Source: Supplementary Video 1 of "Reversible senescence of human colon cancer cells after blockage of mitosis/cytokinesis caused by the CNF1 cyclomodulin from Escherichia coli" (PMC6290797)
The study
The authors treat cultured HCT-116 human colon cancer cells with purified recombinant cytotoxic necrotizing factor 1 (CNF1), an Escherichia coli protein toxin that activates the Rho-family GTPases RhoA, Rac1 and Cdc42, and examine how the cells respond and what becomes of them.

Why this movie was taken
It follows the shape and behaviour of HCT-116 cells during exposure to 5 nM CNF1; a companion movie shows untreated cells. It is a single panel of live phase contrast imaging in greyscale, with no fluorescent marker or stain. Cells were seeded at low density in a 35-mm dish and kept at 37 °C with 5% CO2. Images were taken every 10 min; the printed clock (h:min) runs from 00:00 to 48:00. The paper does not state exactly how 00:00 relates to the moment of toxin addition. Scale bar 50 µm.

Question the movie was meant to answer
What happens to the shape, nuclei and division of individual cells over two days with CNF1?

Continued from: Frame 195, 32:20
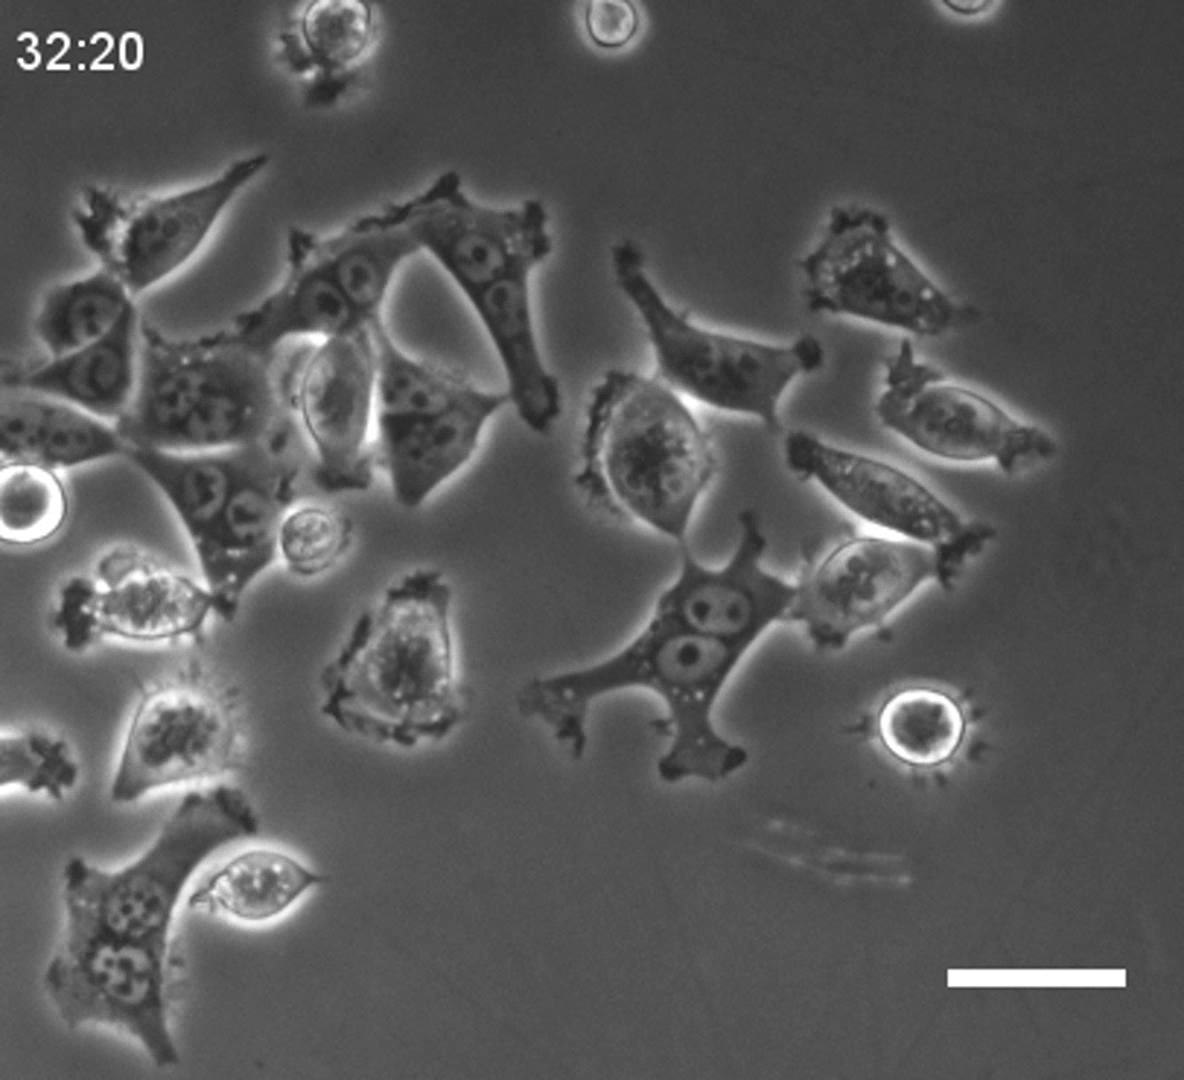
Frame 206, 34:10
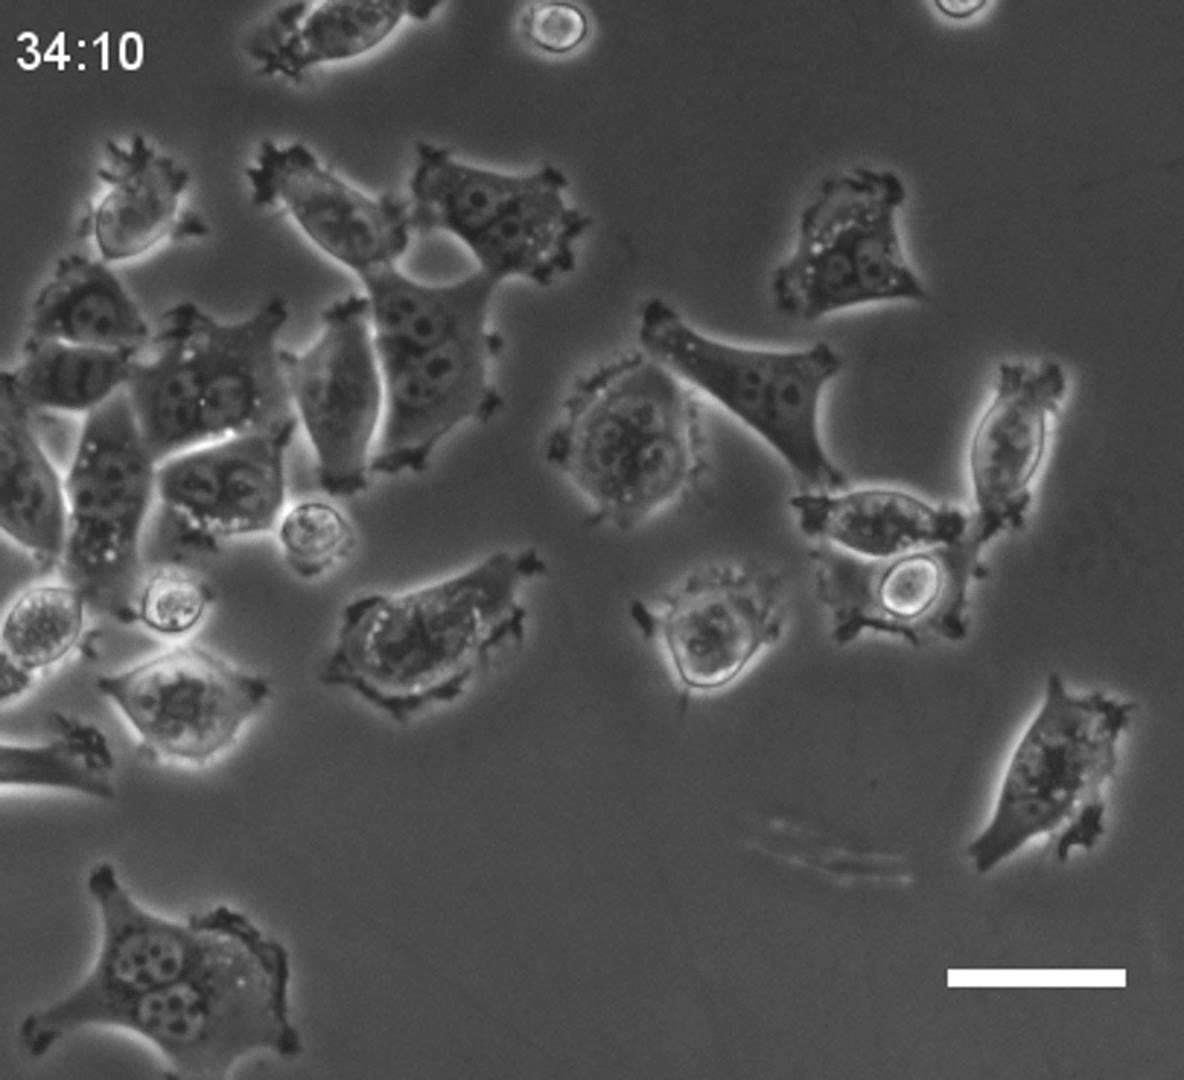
Cells are still leaving the rounded state without dividing, so cytokinesis failure continues to produce enlarged cells. The ringed sphere below the right-hand group, open at 32:20, flattens by 32:40 as one multi-armed cell and stretches to about 60 µm without a sister. After its long rounding, failed mitosis is likely, although its nuclei are obscured.

A ruffled cell at the base of that group takes its turn, becoming a smooth sphere about 23 µm wide by 32:40 and holding it through 33:50. By 34:10 a thin sheet surrounds a refractile oval, with no visible furrow; it is probably respreading as one cell, but overlap remains possible.

The four-armed binucleate cell keeps its two nuclei while spread, then most likely retracts into the compact ruffled cell within 20 minutes, so actomyosin contraction still works. The lowest cell instead extends a broad lamella beside its paired nuclei. The island's outer sphere flattens by 33:20, but crowding at the field's edge hides its outcome.

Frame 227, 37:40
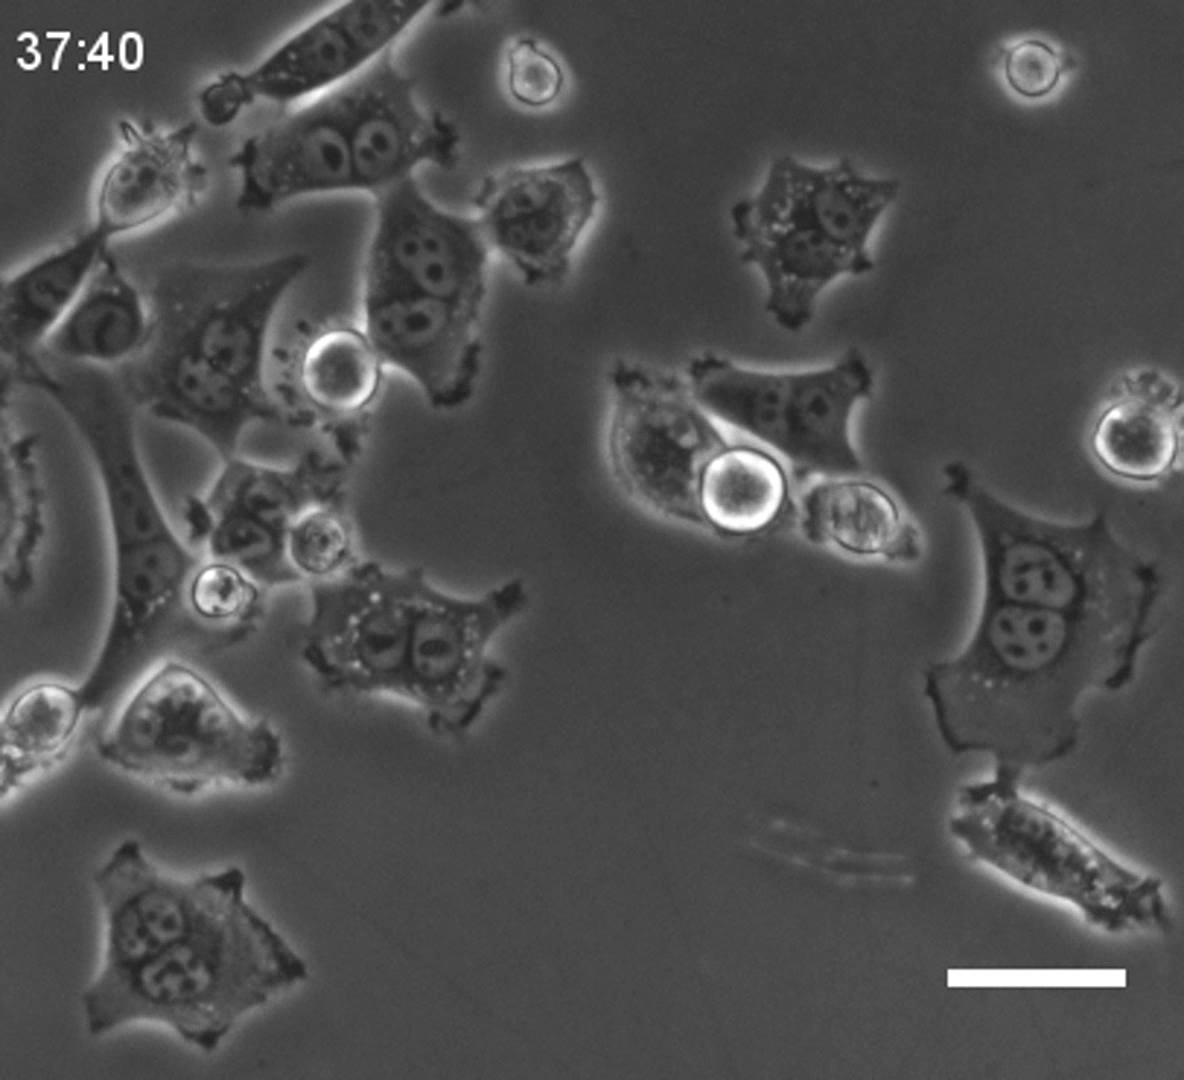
The cells keep a binucleate state after failed division, and at least one binucleate cell is now probably entering mitosis again. The right-hand group's basal cell, which I thought was respreading at 34:10, opens into one sheet by 34:40 with two nuclei side by side. By 37:40 it is a flat polygon about 80 µm long, undivided, so failed cytokinesis is much more likely than overlap.

The compact ruffled cell beside it re-extends three arms and shows two nuclei. It stretches into a spindle by 36:00, then becomes a smooth sphere about 23 µm wide by 36:30 and holds it to 37:40. An island cell rounds more gradually, becoming a smooth sphere by 37:00 with ragged remnants around it. Both could be mitotic, suggesting that the cell cycle continues despite lost cleavage; no furrow is visible yet.

The lowest cell remains binucleate while it contracts and respreads, so the actin machinery still works although daughters do not separate.

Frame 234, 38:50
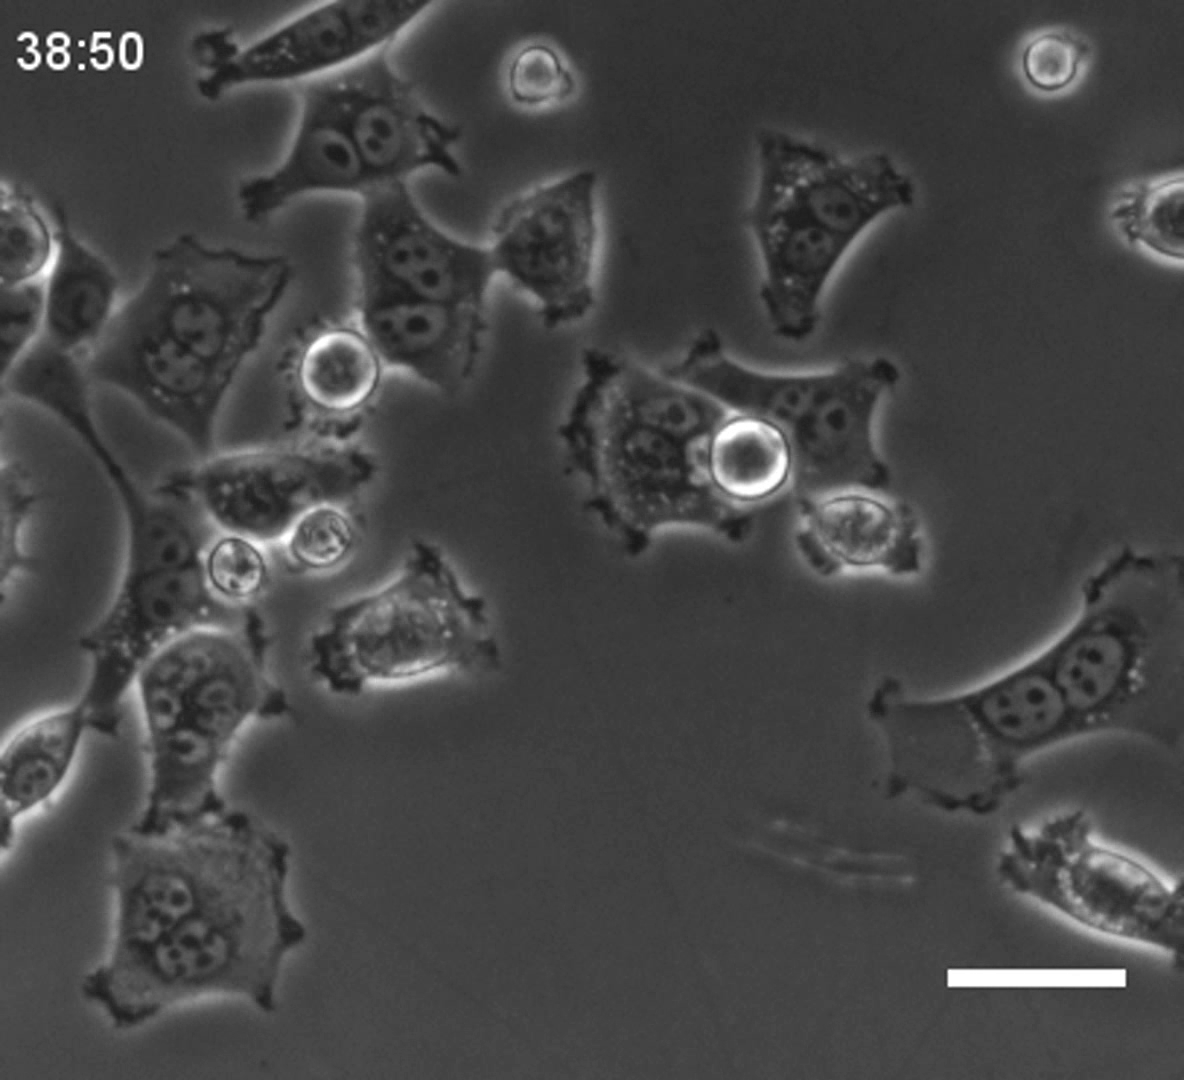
Two cells are probably being held in mitosis while their neighbours keep contracting and respreading. The island sphere has now stayed smooth and round for nearly two hours, and the sphere wedged into the cluster to its right also holds throughout; neither shows a furrow. Mitosis usually takes about an hour or less in cultured cells, so a delay is likely. If these cells are already tetraploid, extra centrosomes could slow spindle assembly, though the chromosomes are not resolved and early death is possible.

The sphere at the field's edge instead crawls about 60 µm with a ruffled margin, favouring contraction over mitosis.

Above the lowest cell, the contracted triangular cell flattens and reveals at least three nuclear profiles, probably after earlier failed division. The binucleate cell beside it contracts within ten minutes by 38:40, then starts to reopen. The large binucleate cell on the right swings its axis and extends a broad lamella, its paired nuclei realigning with it. Failed cleavage has therefore not stopped contraction, protrusion or repolarisation.

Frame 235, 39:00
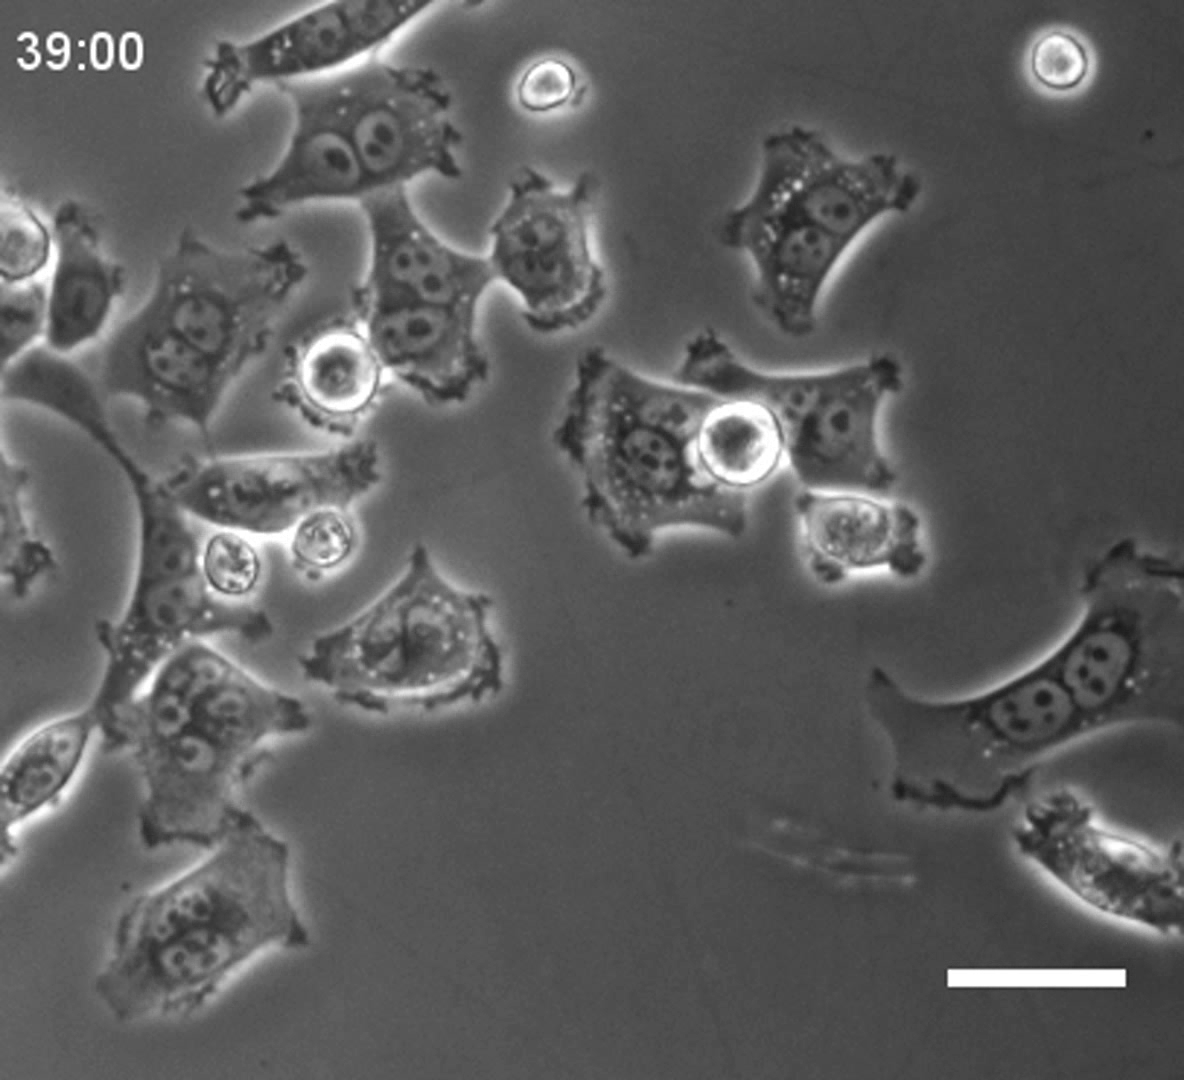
The multinucleate cells keep remodelling their edges without progressing toward division. The binucleate cell above the lowest one completes the recoil that had begun to reopen: its compact, bright body flattens into a broad, ruffled triangle within ten minutes. The lowest cell does the opposite, pulling in one corner and narrowing while its nuclei stay clustered. Adhesion and actomyosin tension are therefore being rebalanced cell by cell, not across the whole population.

In the large binucleate cell, the lamella persists, but its scattered ruffles become a nearly continuous dark fold along one side, while the opposite corner draws to a smooth point. Rac1-driven actin assembly and local retraction probably coexist here. Its two nuclei, each over 20 µm long, remain pressed together.

Both suspected mitotic spheres remain round, with no furrow, extending their likely delay. The crawling cell at the field's edge is no longer visible; it probably left the field, though detachment cannot be excluded.

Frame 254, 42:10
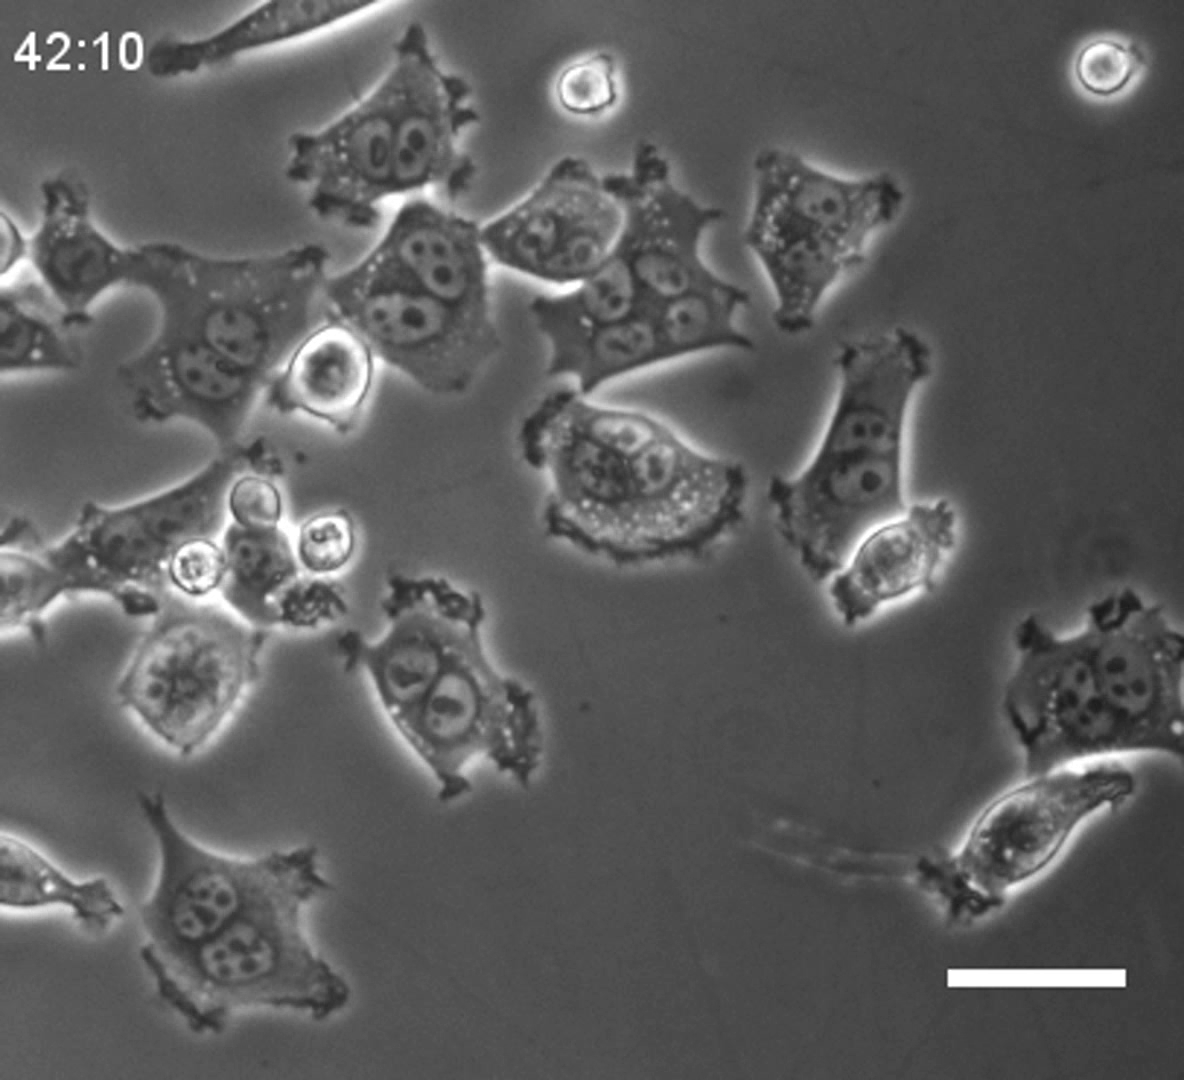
One probable mitosis ends without cleavage, so failed division now compounds: a cell goes from two nuclei to about four. The sphere wedged into the right-hand cluster, most likely the cell seen as binucleate before it rounded, loses its smooth outline from 39:10 after nearly three hours. It flattens between its neighbours by 40:00, and by 42:10 it is one broad cell with four separate nuclear profiles of unequal size. Chromosomes were therefore probably replicated and segregated again, perhaps on a multipolar spindle, and nuclear envelopes reformed without stable cytokinesis.

The island sphere stays round and undivided throughout, changing only small dark feet at its edge. Over five hours, this suggests strong mitotic delay or a stalled cell, though its chromosomes are unseen.

The elongated cell below the island is a sphere from 39:20 to 40:30, and by 41:10 a flat dark cell and a ball about 15 µm wide occupy its place, still touching at 42:10. Unequal cleavage or a pinched-off lobe could explain this; crowding prevents choosing.

The cell above the lowest one spreads enough at 39:50 to show about four nuclei, then contracts into a compact disc by 42:10.

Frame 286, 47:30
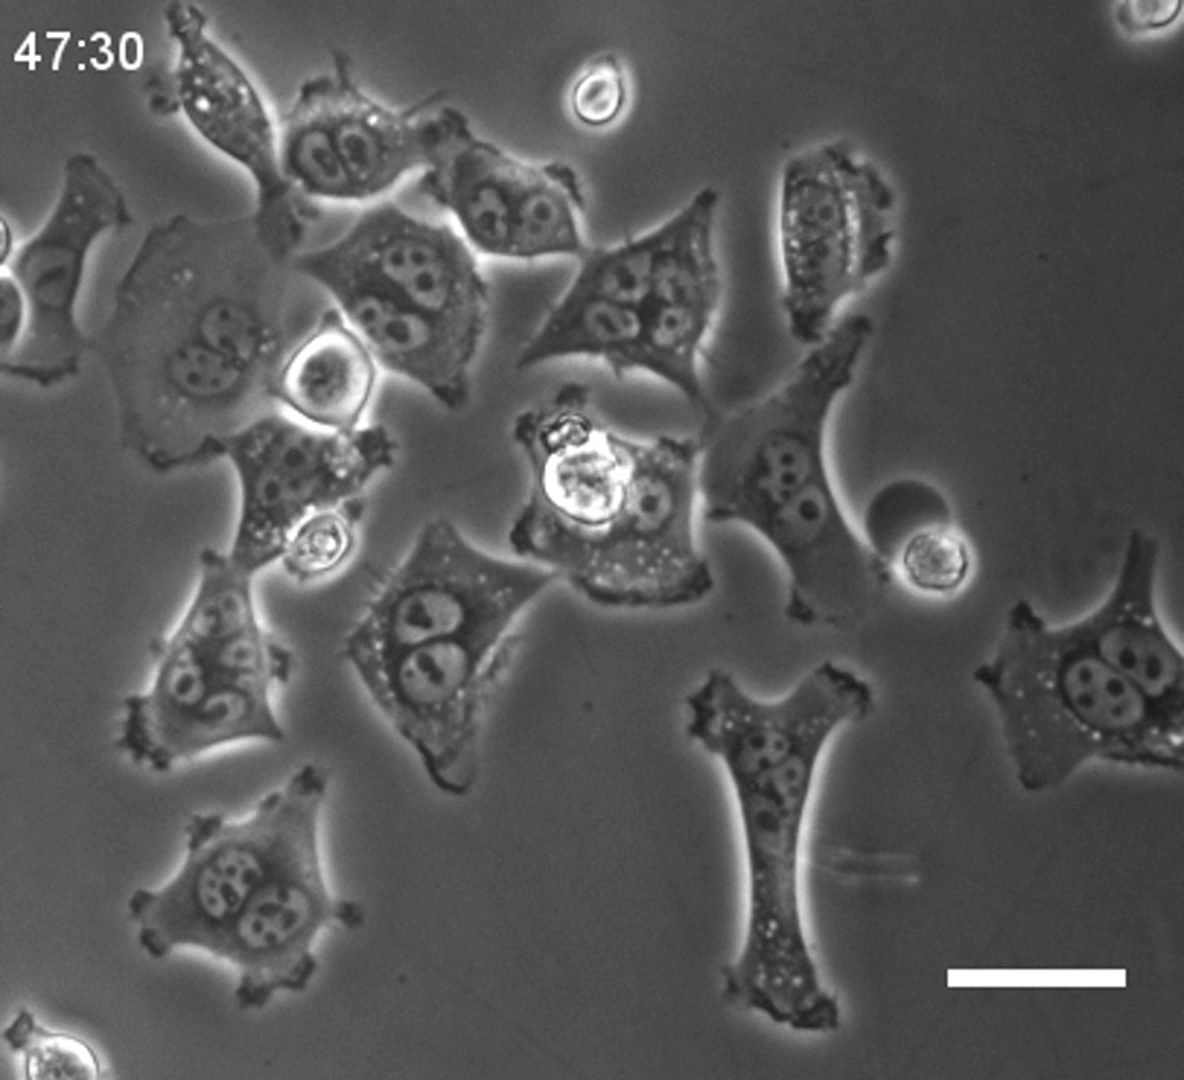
By two days the surviving cells are mostly large and multinucleate, and a few neighbours are probably dying. The small cell beside the right-hand binucleate cell rounds into a granular sphere by 43:00, never respreads, and carries a smooth, dark balloon from 45:50. Such blistering suggests loss of membrane and volume control, although no viability marker confirms death.

The unequal pair below the island does not stay apart. By 42:20 the ball flattens against the dark cell and is no longer a separate body, so this cleavage most likely regressed too. The resulting cell contracts, turns granular, crawls onto the central multinucleate cell by 45:40, then becomes bright and fragmented there. It is probably dying on its neighbour; engulfment remains possible.

The island sphere is still round after more than ten hours, with only an angular outline where neighbours pull on it. This fits prolonged mitotic arrest or a stalled, dying cell.

Above the lowest cell, the compact disc reopens with about four nuclei. The neighbouring four-nucleus cell stays undivided, and the lower-right cell stretches to about 100 µm, so cytoskeletal remodelling outlasts successful division.

